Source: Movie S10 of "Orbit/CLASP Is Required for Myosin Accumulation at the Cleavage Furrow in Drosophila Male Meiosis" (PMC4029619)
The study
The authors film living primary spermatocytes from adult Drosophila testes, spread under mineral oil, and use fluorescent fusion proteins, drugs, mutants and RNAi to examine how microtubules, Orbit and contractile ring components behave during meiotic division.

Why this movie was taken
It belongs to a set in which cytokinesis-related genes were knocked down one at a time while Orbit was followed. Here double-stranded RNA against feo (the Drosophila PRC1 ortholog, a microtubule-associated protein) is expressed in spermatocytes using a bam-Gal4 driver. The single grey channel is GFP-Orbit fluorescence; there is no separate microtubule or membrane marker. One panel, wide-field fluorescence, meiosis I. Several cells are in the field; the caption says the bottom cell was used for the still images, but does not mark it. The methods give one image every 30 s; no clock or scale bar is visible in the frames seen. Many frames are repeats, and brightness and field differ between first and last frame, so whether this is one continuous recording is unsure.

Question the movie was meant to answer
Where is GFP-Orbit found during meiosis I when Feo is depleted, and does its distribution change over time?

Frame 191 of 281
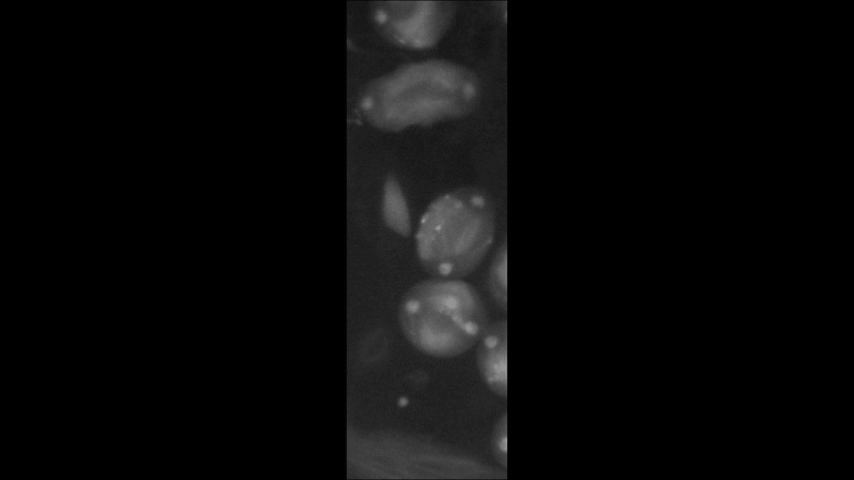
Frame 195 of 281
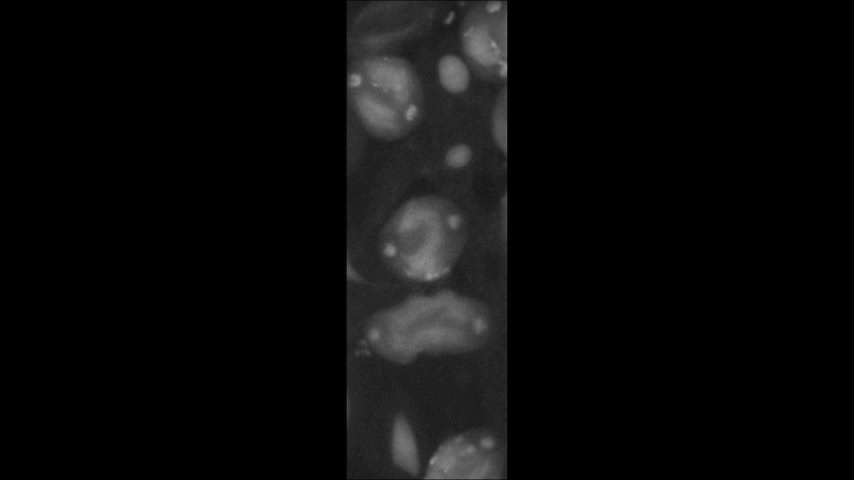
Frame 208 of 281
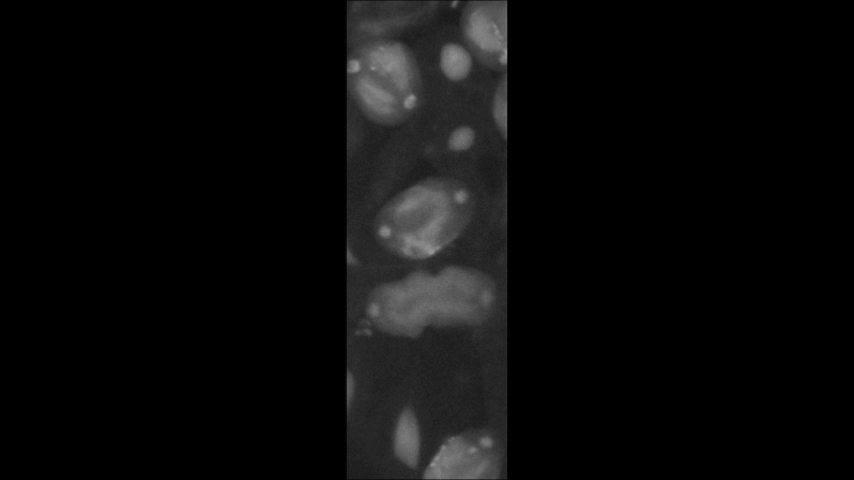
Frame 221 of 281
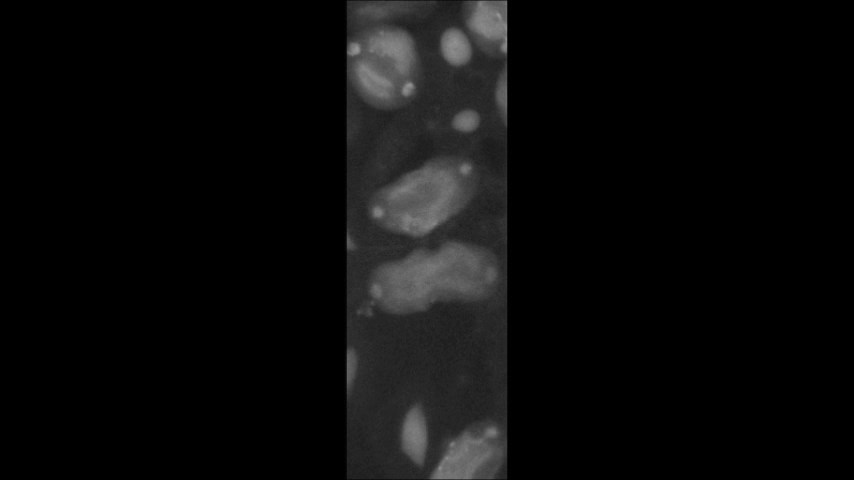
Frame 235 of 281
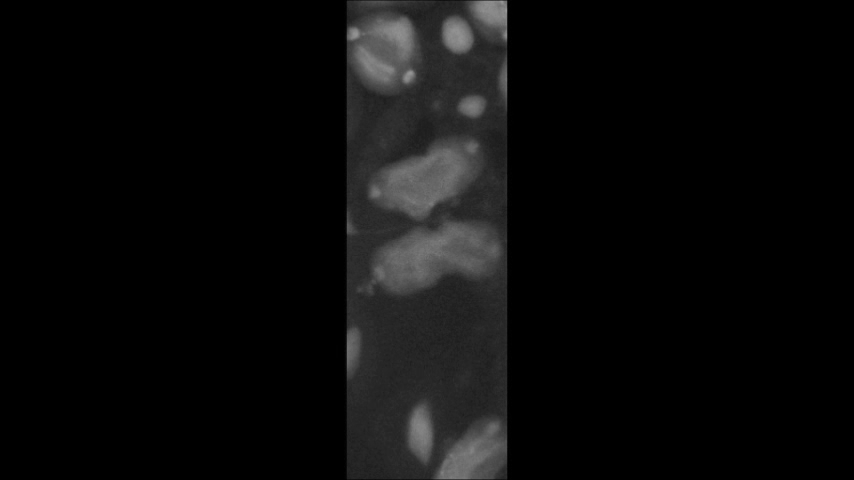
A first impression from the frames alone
The notch seems to travel along the cortex instead of ingressing at a fixed equator. Seen: at about 191-208 this indentation lies nearer one pole, beside an angular lobe. By about 221 it is near mid-cell, and by 235-262 it is past the middle toward the other pole, while the lobe rounds off. The poles are nearly still after 221. Known: a furrow positioned by a stable spindle midzone normally stays in place. Inference: without Feo, contractility may form but not be anchored, so a contraction or bleb-like deformation drifts. The notes call this stalled cleavage and do not describe the displacement. It was judged by eye on a tilted cell, so rolling could contribute.

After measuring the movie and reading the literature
A failing furrow shifts about a sixth cell-length
In one of two measured fly sperm-precursor cells depleted of Feo, the deepest point of the dent on one side moved from about 0.41 to about 0.59 of the cell's length while a bulge beside it flattened and the dent opposite disappeared; whether a contraction really travelled was not tested.

What is not tested comes first. Whether contractility moved, whether the cell rolled, and whether lack of Feo is the cause need a myosin or membrane marker, z-stacks and a measured control. The movie has none of these, and my outline of control S6 failed.

A dividing cell's furrow normally forms at the equator and closes in. The first reader saw the notch in a Feo-depleted spermatocyte slide along the cell and suggested that contractility is unanchored. I measured two feo cells in this one movie. In 1 of 2 the notch crosses the middle.

The movie holds 42 distinct images with a field jump at 195. In the central cell the deepest point of the lower indentation goes from 0.41 of cell length at frame 188 to 0.49 at 215, 0.55 at 235 and 0.59 at 275. Other thresholds agree from 195 on, with a smaller shift at the strictest.

Three observations narrow the meaning. The indentation is broad, about 0.3 to 0.8 of the length, and its weighted centre moves only from 0.48 to about 0.59. The early notch is the step beside an angular lobe that rounds off. An opposite notch, at 0.59 at first, drifts to 0.52 and is lost by 248-255, leaving a bent cell indented on one side. Nearly half of the shift occurs while the poles still separate.

I favour shape relaxation of an oblique, failing furrow in this cell, at about 50%; that is inference. Against it, the concavity centre does move, the opposite notch moves the other way, and in the neighbour the lower notch barely moves (0.48 to 0.50) and does not cross. A pivoting contractile zone fits the opposite movements. Roll is also open: the left pole spot shifts by some 14 px, yet is back on the axis at 248, and these spots were placed by hand. Outlined area grows by 15%, so flattening or focus contributes.

Figure 7C appears to show this cell before and after the change; the passages read discuss only missing Orbit foci. One-sided ring loss and regression is known in COPII-depleted spermatocytes, the nearest paper opened; only the axial shift would be new. In S2 cells, feo RNAi leaves furrowing unaffected. A fair label is a modest outline change of a failing furrow in one cell.

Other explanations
1) Real drift or pivot of an unanchored contractile zone (about 20%). For: near-monotonic shift at five thresholds; upper and lower notches move in opposite senses. Against: broad, nearly stationary concavity; crossing in 1 of 2 cells. Needs a myosin marker: not available here.
2) Roll of the cell or change of plane bringing another part of a tilted furrow to the outline (about 20%). For: a tilted ring seen from another side would swap the notch offsets; the left pole spot moves from -8 to +6 px across the axis (175-241); the cell turns from -11 to -26 deg in plane. Against: the left spot is back at 0 at 248, the right stays at 5-9 px until 241 and reads 12 at 248, and pole separation is steady after 215. These cross-axis values come from hand-placed spots and are good to a few px only. Needs z-stacks: not available.
3) Flattening, focus or outline artefact, bleed from the neighbour, splice (about 10%). For: area +15%, signal +9%. Against: the lower side faces empty background; trend kept across thresholds; most of the shift follows the field jump at 195.
Absence of Feo as cause is untested under every explanation.

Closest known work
Nearest opened: PMC11050551 (passages): in COPII/Sar1-depleted Drosophila spermatocytes rings form, leave one side of the furrow, and that side returns to its initial state. Same: cell type and one-sided regression. Different: gene, ring markers, and no axial shift in the passages read. What would be left as new is only the axial shift of the remaining notch, in 1 of 2 feo cells.
PMC1894651 (opened, passages): feo RNAi in S2 cells; furrow formation and ingression unaffected. Same protein, different cell; speaks against a simple anchoring role.
PMC10238489 (opened, passages): Pbl isoforms and polar myosin adjust furrow position during ingression in Drosophila neuroblasts. Same idea, different cell and gene.
PMC12013513 and PMC7349700 (abstracts only): one-sided furrowing in C. elegans zygotes and in multinucleate Dictyostelium.
The original feo spermatocyte work (the source paper's reference) and anillin furrow-instability papers were not found in these searches, so not checked.

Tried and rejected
Tip-to-tip and pole-spot axes: same trend. Five thresholds: trend kept from 195, smaller at the strictest. Area left of a cut at the notch rises 0.40 to 0.62 but follows the cut; split at the centroid it stays 0.49-0.52, which is nearly forced by that choice, so volume transfer is neither shown nor excluded. Control S6 outline merged neighbours, values discarded; by eye its myosin foci seem fixed, which is not a measurement. S9 (anillin RNAi) ends with a one-sided notch by eye, so one-sidedness is not specific to Feo. Upper cell at 201: poor outline, not used. Some pole seeds are off (right spot at 195, left at 221), so single pole values are not relied on. Side note, not pursued: a small bright dot sits at the step of the upper feo cell at 248-261 although the paper counts 0/11 with foci; debris lies beside it.

